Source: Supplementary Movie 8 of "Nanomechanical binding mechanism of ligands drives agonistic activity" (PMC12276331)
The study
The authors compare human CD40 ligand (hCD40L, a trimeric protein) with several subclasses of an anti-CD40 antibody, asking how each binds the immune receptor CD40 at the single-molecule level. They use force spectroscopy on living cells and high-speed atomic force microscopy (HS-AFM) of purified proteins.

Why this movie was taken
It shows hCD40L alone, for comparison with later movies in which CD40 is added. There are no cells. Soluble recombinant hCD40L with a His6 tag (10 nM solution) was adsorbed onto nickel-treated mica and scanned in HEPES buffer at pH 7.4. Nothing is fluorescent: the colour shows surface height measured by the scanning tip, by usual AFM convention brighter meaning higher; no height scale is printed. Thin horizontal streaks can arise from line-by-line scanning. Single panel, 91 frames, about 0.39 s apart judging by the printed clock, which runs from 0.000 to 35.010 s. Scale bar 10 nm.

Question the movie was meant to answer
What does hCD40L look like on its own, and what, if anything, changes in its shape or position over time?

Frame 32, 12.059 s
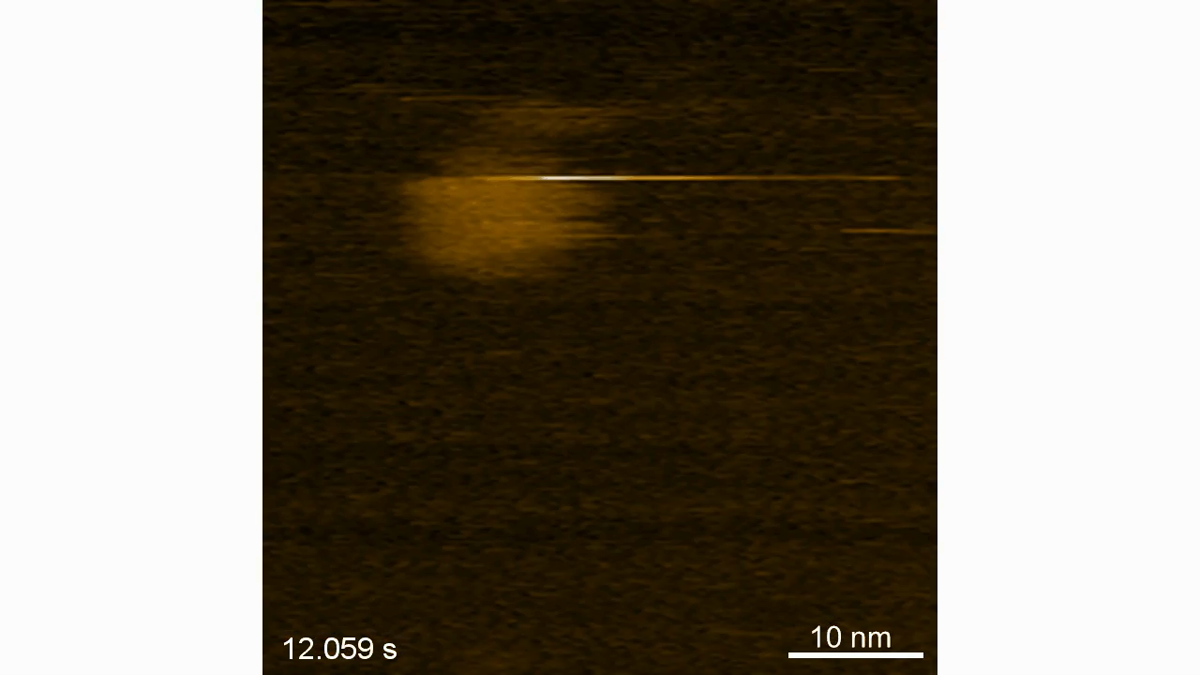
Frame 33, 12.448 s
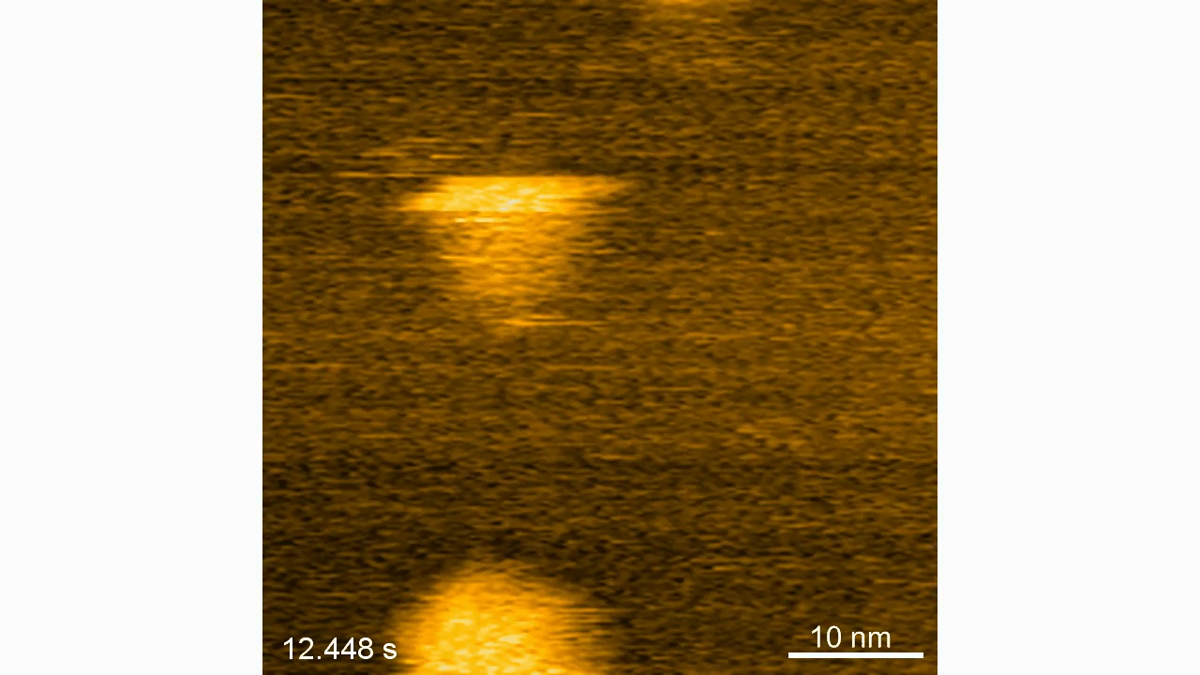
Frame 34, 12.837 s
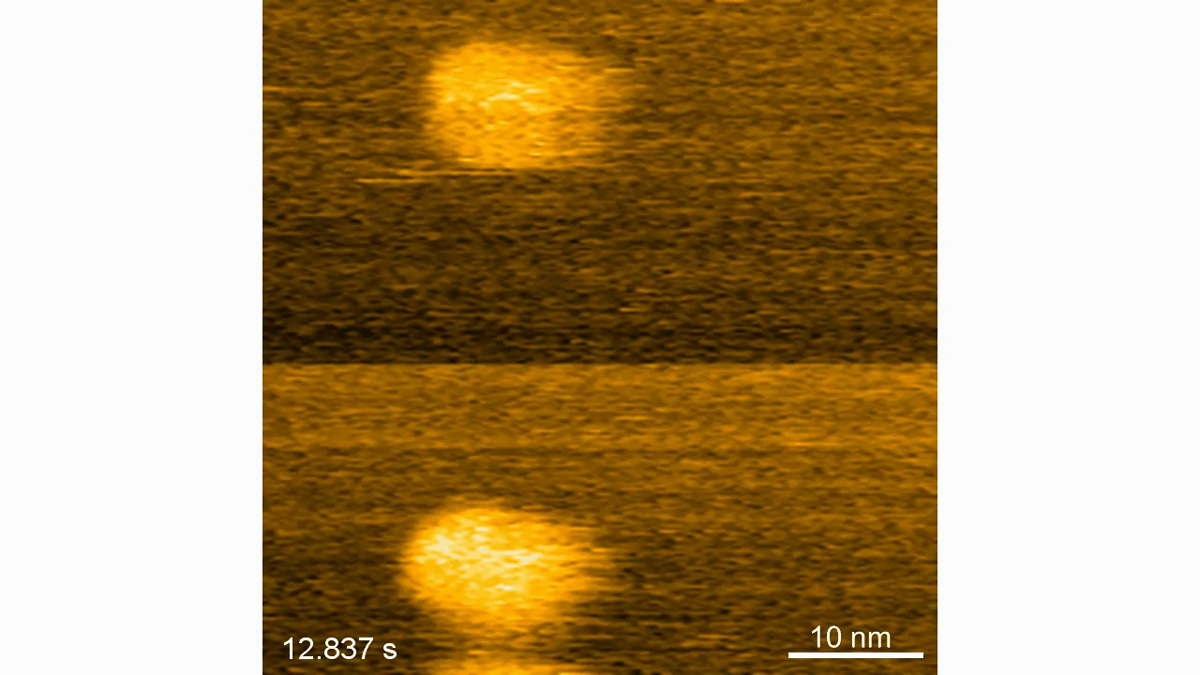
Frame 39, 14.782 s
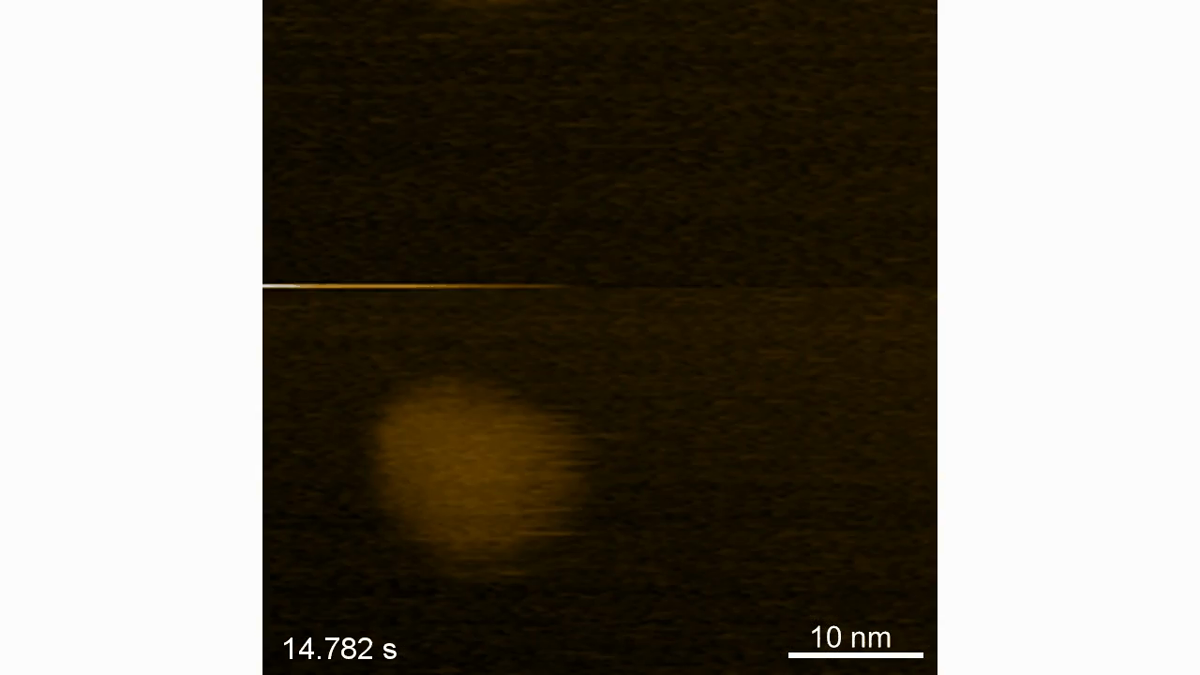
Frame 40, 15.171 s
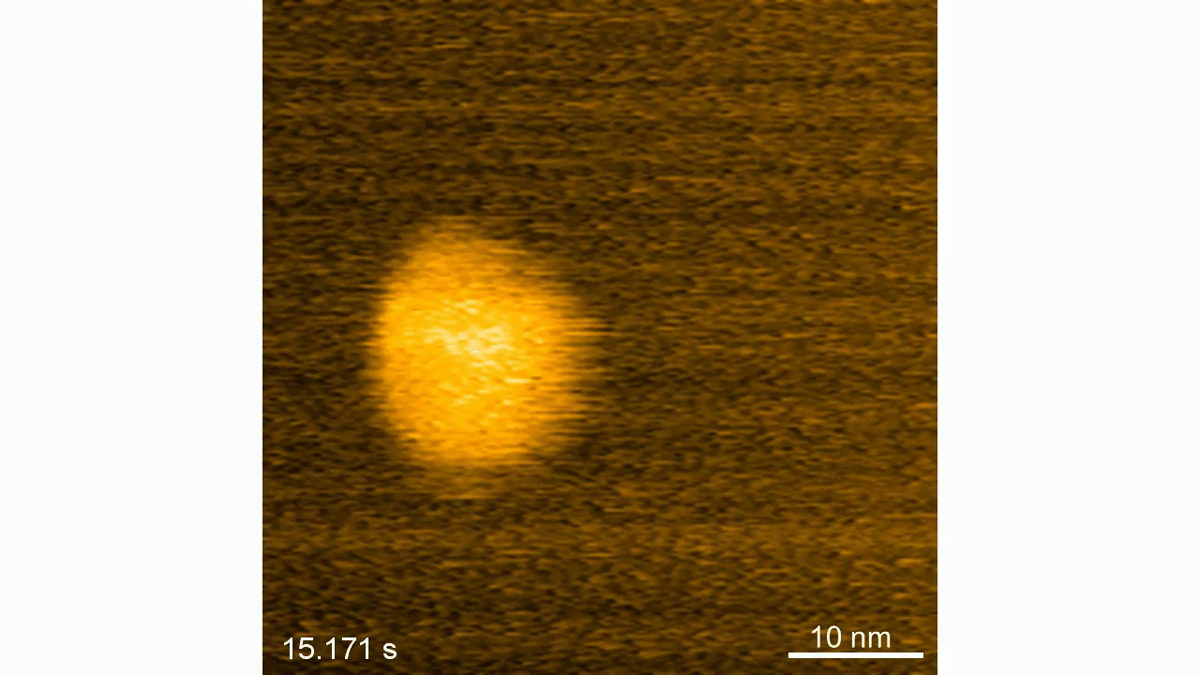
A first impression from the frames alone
One of two equally high hCD40L particles loses about a third of its height in a sub-second event and never regains it. Seen: both domes are equally high through 11.670 s. At 12.059 s the neighbour is broken at a spike line. At 12.448 s it starts at full width and full height, then steps down within about 3 nm of slow scan and tapers. At 12.837 s it is a rounded dome again, but only about two-thirds as high as the main one. It is still about 40% lower at 35.010 s, while the main dome keeps its height in the same frames. Domes in this part of the scan were full height earlier, so scan position alone does not explain it. Inference: at about 50 nm per 0.39 s frame, 3 nm of slow scan is roughly 20-25 ms, so the step at 12.448 s may have caught the particle changing under the tip, if it is not a tracking error. Loss of about one third without narrowing could mean loss of one subunit, tipping to a lower seating, or partial unfolding. Loss of one of three equal subunits need not give a one-third height drop.

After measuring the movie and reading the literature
A protein particle flattens in two disturbed steps
In one movie, one of two equally tall CD40-ligand particles became lower in two steps, both times when its own scanned image broke up, and the second time with a sideways shift, so it was probably knocked or flattened by the scanning tip, although that cause could not be tested.

The cause of this event cannot be tested here: there are no force, amplitude-error or retrace data. What can be tested is whether the change is real, and it is, in 1 of 2 particles in one movie.

Purified CD40 ligand, a three-subunit protein, sits on mica under a scanning tip. From frame 12 a second dome is seen about 29 nm above the main one. Its height relative to the main dome is 1.005 +/- 0.040 in frames 13-31 (n=13), 0.804 +/- 0.044 in frames 34-38 (n=5) and 0.698 +/- 0.040 in frames 85-91 (n=6); plateau values are roughly 1.0, 0.75 and 0.63. Scan position and colour saturation do not explain this. Measured against background noise the neighbour drops from 22.3 to 15.6 to 13.5, but this ruler wanders by about 12% on the main dome, so it supports the first fall and the total, not the second fall alone.

The first reader's account needs correcting. There are two falls. The second comes with a shift of about 5-6 nm and narrowing. The neighbour is out of view or edge-only in frames 39-79, so identity and constancy there are assumed. Scan direction is unknown, so frame 33 cannot be read as a 20-25 ms step.

The likeliest cause is the tip disturbing a weakly held particle. Both falls (2 of 2) lie in the neighbour's two runs of disturbed frames, 32-34 and 82-85; of its other frames only edge-cut frame 64 is flagged, 8 of 40 in all. The main dome is flagged in 3 of 90 frames, during scan-wide noise, and keeps its height. This shows coincidence, not order, because the score partly contains the change itself. Tip disruption of strong protein bonds at a similar amplitude is known.

Loss of a subunit is possible but unshown: low displaced material appears in frames 32-33, no fragment is followed, width is kept after the first fall, and volume is corrupted by drift. A double-tip ghost is not excluded, since before the event both domes share the same x within about 0.3 nm and look alike; equal height and the later shift speak against it.

The paper describes Movie 8 only as globular hCD40L and shows one static dome. Movies 9-12, viewed by eye, show no repeat but are short and contain CD40. Searches found no match. The result is one particle and probably a familiar tip effect: low interest, useful as a caution about heights of isolated hCD40L.

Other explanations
1. Loss of a subunit (tip-induced or spontaneous), about 17%. For: two successive lower levels; low displaced material in 32-33, including a blob at the upper edge of frame 33. Against: no such blob in frames 34-36; width kept after the first fall; step sizes do not identify subunits; TNF-alpha, a relative, decays at 1.7e-3 per s, about 0.07 events expected for two particles in 20 s if CD40L were alike (inference). The test it needs, volume, fails: slow-axis drift changes apparent dome length from about 110 to 240 px.
2. Second tip apex (neighbour is a ghost of the main dome) with changing tip-borne material, about 10%. For: before the first fall dx is -0.22 +/- 0.31 nm and the domes look alike (correlation 0.95, 0.80, 0.96), still 0.92 and 0.93 after the falls. Against: equal height within 4% needs a coincidence; the offset later moves about 6 nm; main width does not change. Not excluded.
3. Exchange with another particle while out of view (bears on the second fall only), or local unfolding, about 6%.
4. Display, background or scan-position artefact: about 2%.

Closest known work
Nearest, opened: PMC7496922: HS-AFM tip disrupts streptavidin-biotin even under gentle scanning at 3.3 nm free amplitude. Same: the scanning tip alters protein assemblies. Differs: other molecules, occupancy rather than dome height. Left as new: only an example, one hCD40L particle falling in two steps with a shift, cause unproven.
PMC7283243 (opened): TNF-alpha trimer-to-monomer decay by nanolevers; related protein, no AFM.
PMC5015024 (abstract only): TNF monomer exchange.
PMC12276331 (source, opened): does not report it.
Searches in checks returned no matching CD40L observation.

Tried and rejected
Slow-scan direction: drift against apparent dome length gave no secure direction or up/down alternation (p=0.085), so time order in frame 33 and the 20-25 ms step are not established. Volume: dominated by slow-axis drift. First disturbance score: main-dome flags at the bottom came from clock and scale-bar text, replaced by a check with text excluded. Same particle imaged twice by scan reversal: the domes move together, not mirrored, and later differ in height and x; partial copies at the bottom of frames 34 and 86 remain unexplained. Frame 34 has a mid-frame background step, handled by line subtraction; its main reading in a check picked the edge copy and was ignored.

